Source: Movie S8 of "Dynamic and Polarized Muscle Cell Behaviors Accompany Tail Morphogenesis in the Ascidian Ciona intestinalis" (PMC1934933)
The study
The authors introduce plasmids for fluorescent proteins into one-cell Ciona embryos by electroporation, film the muscle cells live as the tail forms and lengthens, and compare wild type embryos with embryos in which muscle development is disturbed.

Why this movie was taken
To look at the surface of wild type muscle cells faster than laser scanning confocal microscopy allowed. The embryo carries sna>GPI-GFP: the snail promoter drives a membrane-anchored GFP (green) that marks the plasma membranes of muscle cells. Single channel, spinning disc confocal. The paper images this marker from neurula to tailbud stages. A clock in seconds and a Z value are printed top left; the clock reads 0 s in the first frame and about 2401 s in the last. It is not stated whether the movie is one continuous recording or several joined together, so the clock may restart. No scale bar is visible in the frames supplied.

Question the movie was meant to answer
What do the membranes and outlines of muscle cells do over short times, and does this differ between stages?

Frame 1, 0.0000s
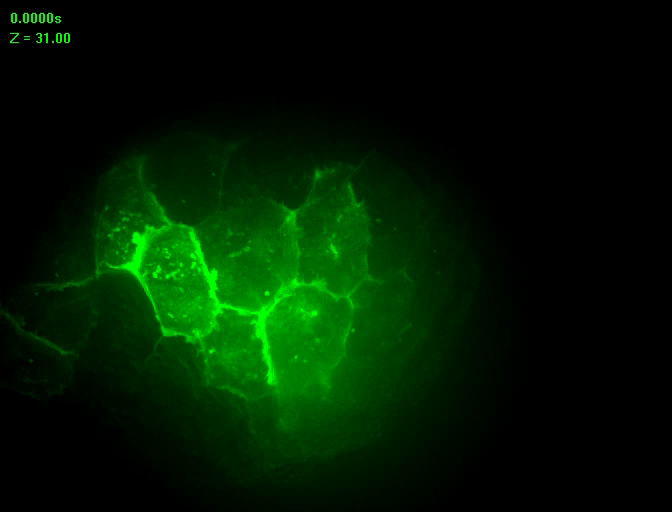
This is a sheet of muscle cells on the flank of a Ciona embryo. In ascidians, a small, nearly fixed set of mononucleate cells lines each side of the notochord (about 18 per side in the larva). As the tail forms, these cells rearrange and elongate without fusing, later building the myofibrils that power swimming. GPI-GFP is made in the secretory pathway and anchored in the outer leaflet of the plasma membrane, so it reports cell outlines and fine protrusions. Fast imaging asks whether those outlines are quiet or constantly reworked, and whether this changes with stage.

Here the cells are still broad polygons meeting at three-cell corners, not long, aligned fibres, which suggests an early stage, probably neurula to early tailbud. Their borders are ragged: short spikes and small frilly flaps project from contacts and corners onto neighbouring cells, as expected of motile edges, although one frame cannot show movement. The thickest borders probably combine two apposed membranes with overlapping or obliquely viewed edges. Bright spots within the outlines could be endosomes or Golgi-derived carriers, or small folds of the surface facing us. Neighbours differ strongly in brightness, consistent with mosaic plasmid inheritance after electroporation, so dim cells need not be less active.

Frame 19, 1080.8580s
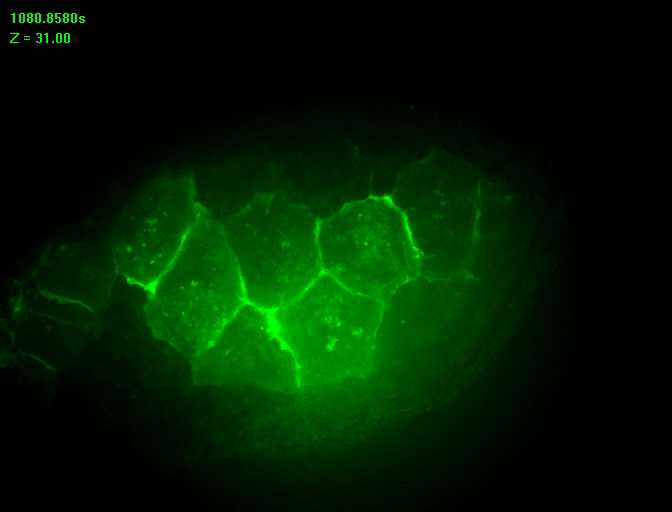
The muscle cells keep reworking their edges while holding on to their neighbours. Over 18 minutes the central cells keep the same partners, with no division or completed neighbour exchange, although one short contact between a lower and an upper central cell shrinks to about half its length. The fine spikes at the row's outer corners withdraw within about 8 minutes. The contact between the two lower cells starts fairly straight, throws out a ragged flap by about 10 to 14 minutes, and ends with its bright membrane gathered at the upper corner. The thick border between the brightest cell and its upper neighbour thins by about 12 minutes, then returns as a long, straight line, while a small flare appears on that neighbour's free lower edge. Such local, reversible changes probably reflect actin-driven protrusion and retraction, with adhesion keeping the cells joined, though neither is labelled here.

The brightest cell also broadens and becomes more angular, and a further cell appears clearly at one end of the row. Some of this may be real spreading, but the embryo also shifts or rolls through a fixed focal plane, so area and brightness changes, including the loss of its bright spots, are weak evidence. Alignment into long fibres has not begun.

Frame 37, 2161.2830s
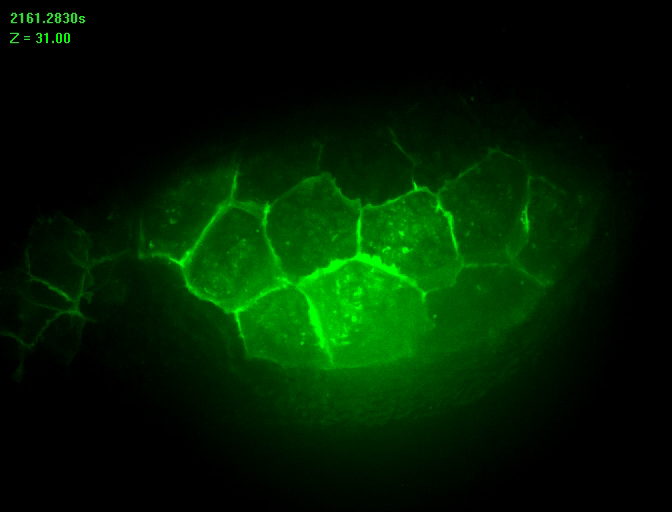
The muscle cells still hold together, but their edge activity is moving from contact to contact. The flap on the contact between the two lower central cells collapses within about 6 minutes to a thin, fairly straight line, which thickens again by the end. Meanwhile the larger, brighter of these cells builds a thick, frilled border against its upper neighbours that persists for over 10 minutes. The spikes point onto the dimmer cell above, so they are probably the brighter cell's own lamella overlapping it. The cell to the left does the opposite, its lobed free edge becoming a smooth, bright line while its profile gets smaller and rounder. Contraction or tilting could explain this.

Partners remain the same, but one short contact shrinks almost to a four-cell point. This could be the start of a neighbour exchange, though no new contact has opened. The lower cell's spots fade, then return as denser dots and streaks, which fits vesicle traffic or surface folds entering focus. The cells are still polygonal, so rearrangement, if under way, precedes elongation.

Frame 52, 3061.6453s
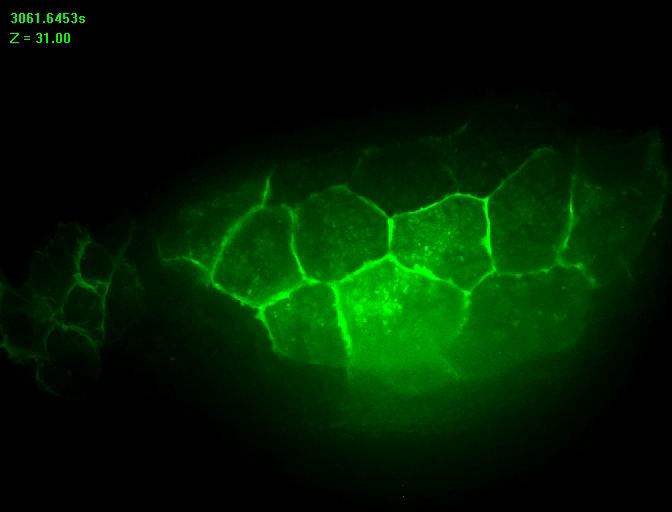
Some of the muscle cells' edges become calmer and tidier, while others stay ragged and the surfaces do not become inactive. The brightest lower cell's frilled upper border persists for about 10 minutes, shrinks to a patch beside the three-cell junction, then largely flattens. Nearby, its upper neighbour loses the ragged lobe at its lower corner and gains a sharper vertex, while several upper contacts become smoother and straighter. Lamella retraction with rising junctional tension could produce this, though actin and myosin are unlabelled. The border between the two lower cells remains thick and ragged, so quieting is local.

The short contact that had almost closed lengthens again, roughly doubling over 15 minutes, weakening my earlier suggestion that it was beginning a neighbour exchange; the central cells keep their partners and remain polygonal. Spots in the brightest lower cell gather toward its upper end, perhaps clustered endosomes or Golgi carriers, or a change in focus. The separate group of smaller cells changes from spiky to rounder outlines; these may be mesenchyme, but the marker alone cannot identify them.

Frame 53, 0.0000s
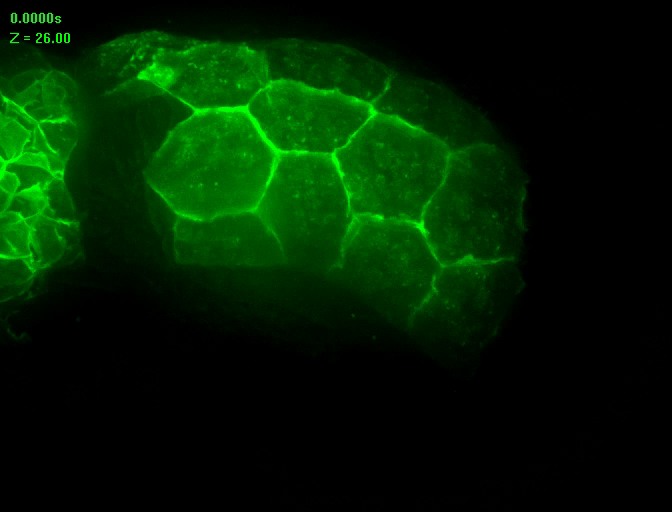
The clock has restarted at a new focal plane and the cell layout no longer matches, so this is a new recording, perhaps of another embryo. No cell can be followed across the break, and the differences are not 50 minutes of change.

These muscle cells form a compact, curved block of staggered, mostly five- or six-sided cells meeting at crisp three-cell corners. The bending flank and rounded end suggest a tailbud embryo, probably older than the first, though its stage is not given. Most contacts are smooth, without the long spikes and frills that opened the first recording, as expected if adhesion and junctional tension now outweigh protrusion. Some ruffling remains: one lower contact looks doubled, probably overlapping or tilted membranes, and another carries a small bright flap. Only later frames can show whether these edges are really quieter.

The cells are still broad polygons, so neat packing evidently precedes fibre-like elongation. The smaller, tightly packed cells beyond the dark gap could be trunk mesenchyme.

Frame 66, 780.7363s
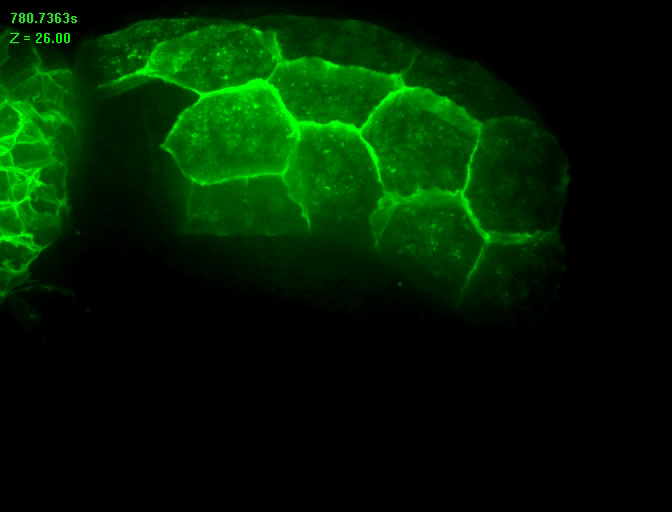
The muscle cells hold a stable, tightly joined pattern while their edges keep moving on a smaller scale. Over 13 minutes every central cell keeps its neighbours and three-cell corners, and the borders make short serrations rather than the long spikes that opened the first recording. This supports quieter edges, though not inactive ones. The bright lobe at the trunk-side end of the uppermost clear cell dims to a smooth, pale web beside a taut, tapered edge. It does not disappear, so overlap or a tilted contact is likelier than a retracting flap. Ragged veils grow at two lower corners, and in the last few minutes a broad, smooth-edged band appears inside one upper border, open to the same two readings.

The block moves away from the trunk cells, the stretch between the same corners grows by about 7%, and the brightest cell becomes slightly shallower across the tail. This could be early elongation, but the tail also rolls or shifts through the fixed focal plane, which could foreshorten the upper row. Added spots in several cells probably reflect vesicle traffic or a closer view of the surface.

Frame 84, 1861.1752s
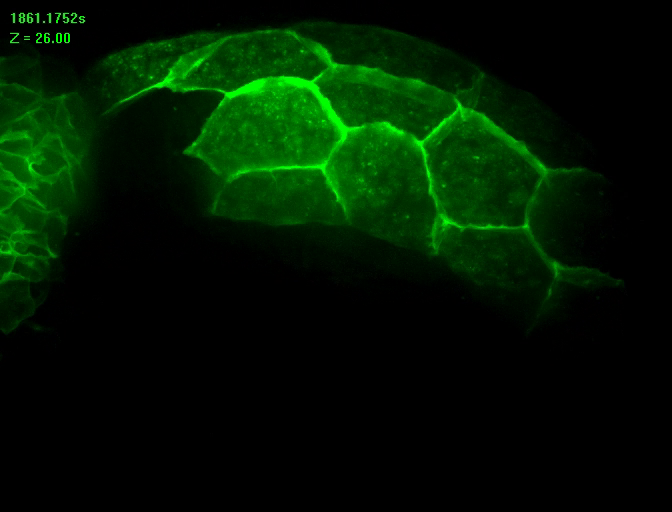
The block of muscle cells is lengthening while every neighbour relationship holds. Its tail-side corners move away about three times as far as its trunk-side tip, so the stretch between the same cell corners grows by about 15% in 18 minutes. Mere sliding cannot explain that, which strengthens my tentative reading of early elongation, though rolling or straightening of the tail could add to it. The brightest central cell lengthens by nearly a fifth along the tail, with little loss of depth. The contact just tailward of it lengthens too, by about a quarter. Elongation here therefore comes with cell shape change and no visible neighbour exchange.

Edges stay active locally. The veil at one lower corner shrinks to a narrow, fluctuating fringe, while the adjoining contact becomes thin and straight. The broad band narrows at one cell's upper border and develops along its neighbour's, fitting a shifting overlap or tilting contact. The brightest cell's upper border thickens and domes late, perhaps through changing tension or pressure. Fine spikes persist, but remain short, supporting quieter edges than in the first recording.

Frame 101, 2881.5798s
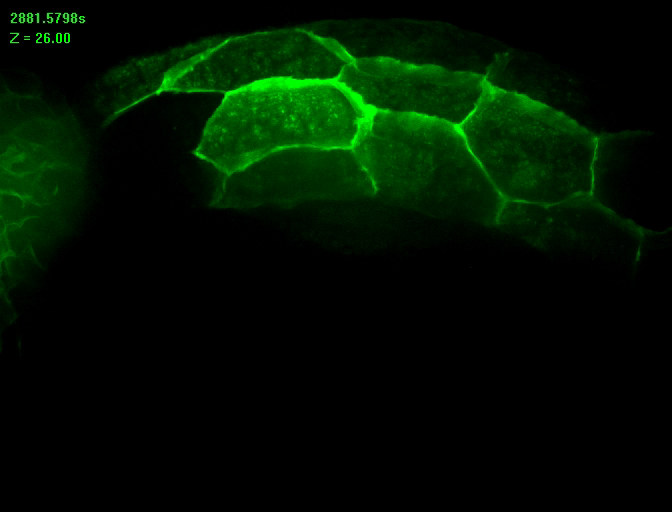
The muscle block keeps elongating along the tail without exchanging neighbours, by about another 15% in 17 minutes, and individual cells now change proportions more clearly. The brightest cell gains roughly a tenth in length and now loses depth too, by up to a fifth between corners. Rolling could foreshorten that depth, and the blurring trunk cells show that the embryo is moving in focus. The contact just tailward lengthens by nearly a fifth, so the stretch is shared along the block. The lower, concave-side corners travel tailward farther than the upper ones, tilting the contact between the middle cell and its tail-side neighbour, and the tail-side end swings up toward the line of the block. This fits straightening of the bent tail, which probably adds to genuine cell lengthening.

Edge activity remains local. The veil at the lower end of that contact shrinks to a stub as the contact becomes smooth and straight, perhaps through retraction and tension. Meanwhile, within about 6 minutes, the brightest cell's tail-side three-cell corner thickens into a persistent knot, probably overlapping or folded membrane. Its spots become more prominent, fitting vesicles or a changed view of its surface.

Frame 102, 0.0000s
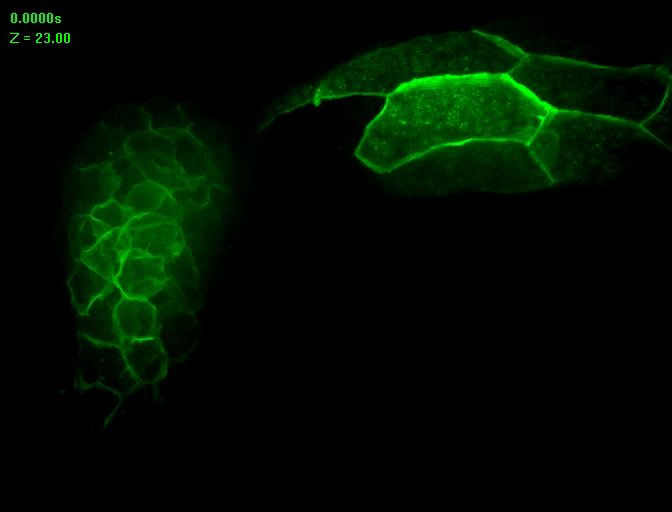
The clock has restarted, but this is the same muscle block: its central corners and neighbours match one for one, so those contacts survived a reframing gap of unknown length. The missing tail-side cells have simply left the field.

If magnification is unchanged, the brightest cell is now about 15% longer with nearly the same depth, and its upper neighbour almost 10% longer. One contact farther tailward has not lengthened, so elongation is uneven, or tilt differs along the tail. Its tail-side knot has reduced to a thin corner with a small fleck, making a transient fold or overlap likelier than a stable junctional structure. The contacts are mostly smooth, though a faint rounded patch lies over the tail-side neighbour, probably a thin lamella overlapping it.

The trunk cells, now in focus, are smaller and rounder, with veils and spikes at their edges. This fits mesenchyme, known to express snail in Ciona, but the marker cannot prove it.

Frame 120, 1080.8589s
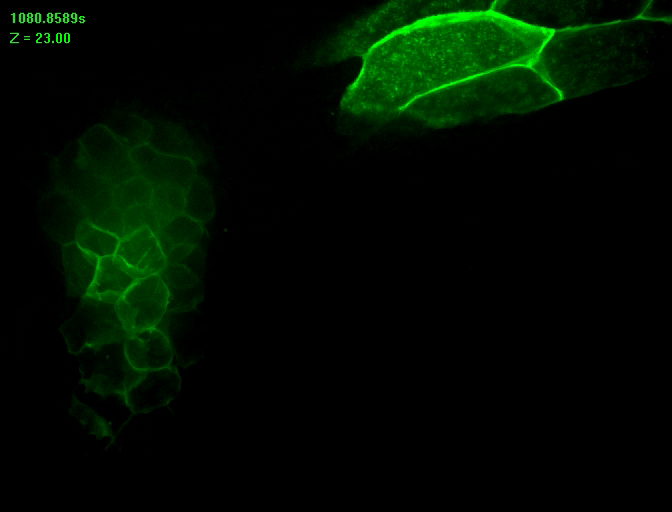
The muscle cells keep elongating unevenly, with every visible central contact intact. The brightest cell's upper edge, measured between the same trunk-side and tail-side corners, lengthens by about 15% while its depth barely changes. Most of this comes in the first 9 minutes, and the next contact tailward again does not lengthen. The tail also swings and lifts away from the trunk, and the brightest cell's lower trunk-side end blurs as it leaves focus, so tilt probably adds to the apparent stretch.

The fleck at its tail-side corner is gone within 6 minutes, supporting a transient fold. A pale band then appears just inside that end, and the rounded patch beyond becomes a narrow triangular web; a tilted contact seen partly face-on could explain both, as could lamellae. Spots spread across the cell, fitting vesicle traffic or a closer view of its surface.

The trunk cells reshape faster, their outlines differing every 3 minutes and spiky processes coming and going at the lower edge. Motile mesenchyme would behave this way, but drifting focus prevents tracking individual cells.

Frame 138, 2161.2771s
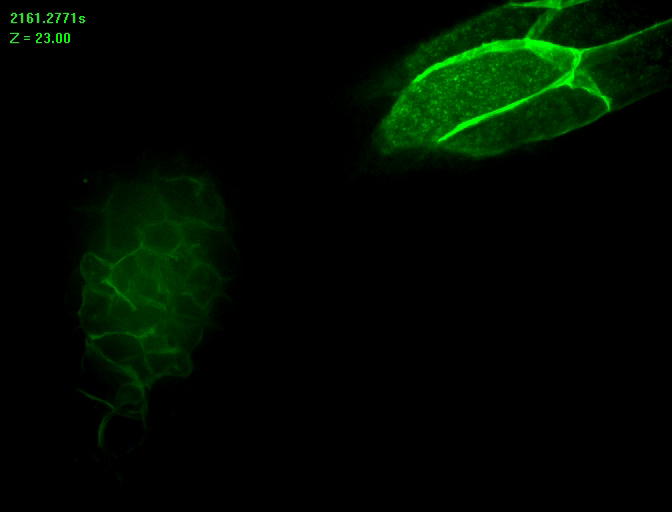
The muscle cells keep all their visible contacts, but their visible lengthening slows as the borders widen at the tail-side corners. The brightest cell's lower contact gains no more than about 5%, and the stretch of its upper border next to its tail-side corner shortens. Between about 3 and 6 minutes into this interval, its sharp, concave trunk-side edge is replaced by a soft, rounded one. So quick a change across the whole end suggests rolling or leaving focus, which could also hide some real lengthening.

The pale band at its tail-side end becomes a triangular web, and a second web spreads along the lower cell's tail-side contact about 6 to 10 minutes later. Tilted contacts seen partly face-on still explain both, but the second web's delay leaves room for local lamellar overlap. No long spikes return, so these edges remain calmer than in the first recording.

The trunk cells change from mostly rounded outlines to angular ones with streaks. Curved processes persist at their lower edge for several minutes, fitting motile mesenchyme, though focus drift contributes.

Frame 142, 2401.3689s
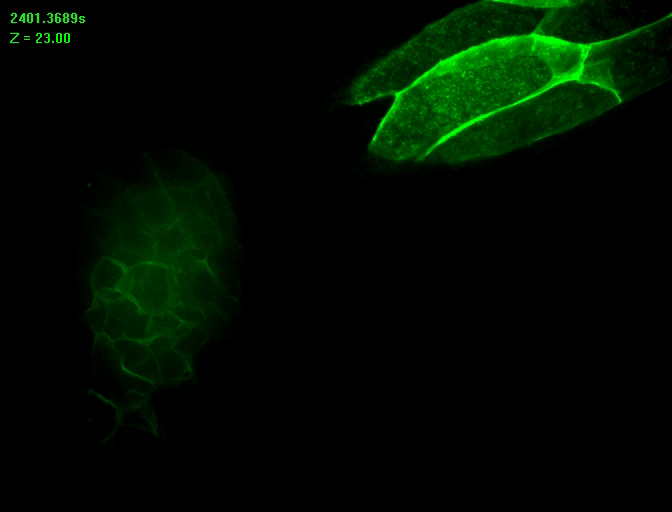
The muscle cells' trunk-side ends come back into view, showing that they remained intact. In the last minute the brightest cell's soft, rounded end becomes a sharp, straight edge, and its upper neighbour's pointed tip appears beside it across a notch. That is too fast and coordinated for growth, so the embryo probably tilted or shifted in focus. The visible lower contact lengthens by about 15% at the same time, mostly because its trunk-side end returns to focus. With both ends visible again, the brightest cell is only about 7% longer than when last seen whole 22 minutes earlier, against about 11% gained in the 18 minutes before that, so elongation has probably slowed without stopping.

In the same minute the brightest cell's tail-side web widens, its smooth face ending sharply where the spotted surface begins. This favours an obliquely viewed contact over a new lamella.

The trunk cells' outlines change minute by minute, and their curved lower process gives way to a forked one; motility or focus could explain this. The muscle cells keep their visible neighbours, without the first recording's long spikes, consistent with calmer edges at a probably later stage.

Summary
Ciona tail muscle forms from a small set of mononucleate cells that elongate while joined to one another; GPI-GFP reports their plasma membranes. The movie joins three recordings.

In the first (0 to about 3062 s), broad polygonal cells extend and withdraw spikes and frilled flaps, probably actin-driven. One flap collapses within about 6 minutes while other contacts flare. A short central contact nearly closes, then reopens, so the central cells keep their partners. By the end several upper borders are smoother, but others stay thick and ragged.

The second (0 to about 2882 s), probably an older embryo, starts with mostly smooth contacts. The block lengthens by about 24% by 1861 s and about 40% by the end without neighbour exchange, while small veils and folds come and go.

The third (0 to 2401 s) shows the same block after an unknown gap. The brightest cell keeps lengthening, faster in the first 18 minutes than afterwards. From the start of the second recording to the end of the third it becomes about 1.8 times as long and over a third shallower, if magnification is unchanged. Defocus hides its trunk-side end, which reappears in the last minute. Rolling and tail straightening probably add to the measured lengthening. No fibres or contractions are visible.

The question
Partly answered. Over minutes, muscle-cell borders protrude, retract, thicken and smooth locally while contacts persist. The first recording's opening frame shows the most ragged, spiky edges, and its 1080 and 2161 s frames show activity moving between contacts. Outer spikes withdraw within about 8 minutes, but some borders are still ragged at 3061 s, so quieting within that recording is local. The second and third recordings have only short serrations, veils and webs; border thickness varies about half as much along each contact at the second recording's start as in the first recording's opening frame, and remains lower in the third. This supports livelier edges early and calmer ones later, during elongation. Another wild type surface movie from the study (S9), with a different membrane marker, also shows broad cells with spiky borders. Stages are unlabelled, however, the first embryo may differ from the later one, and changing focal planes and expression could affect which protrusions are visible.

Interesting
1. Cells lengthen while keeping their neighbours. In the second recording the brightest cell lengthens by about a third and the contact just tailward by about 60%, so the stretch is shared; in the third that contact stops lengthening while it can be seen. The brightest cell's visible area rises only about 10% as its length nearly doubles. Shape change within each cell, rather than intercalation or growth, may drive elongation at this stage. The study's wild type tail movie (S6) likewise shows polygons becoming long rectangles in the same arrangement within about an hour. I am fairly sure of the stable contacts, less sure of the amounts. Three-dimensional stacks measuring cell length and volume would separate shape change from tilt and growth.

2. The spots change from coarse clusters in the first recording to fine, dispersed dots in the third; within the brightest cell they become several times denser from the second recording's start to the third. Membrane traffic could change as surfaces expand, or the dots could be surface folds in a different focal plane. Confidence is low. Labelling endosomes and Golgi with GPI-GFP, or an uptake dye, would test this.

3. The trunk cells reshape within minutes and extend forked processes, while the elongating muscle cells hold stable contacts. They may be mesenchyme beginning to migrate; a similar labelled cluster sits in the trunk, apart from the tail muscle, in the study's other wild type movies (S2, S6). I am sure their outlines change, but not of their identity or true motility. A mesenchyme-specific reporter with tracking through depth would test both.

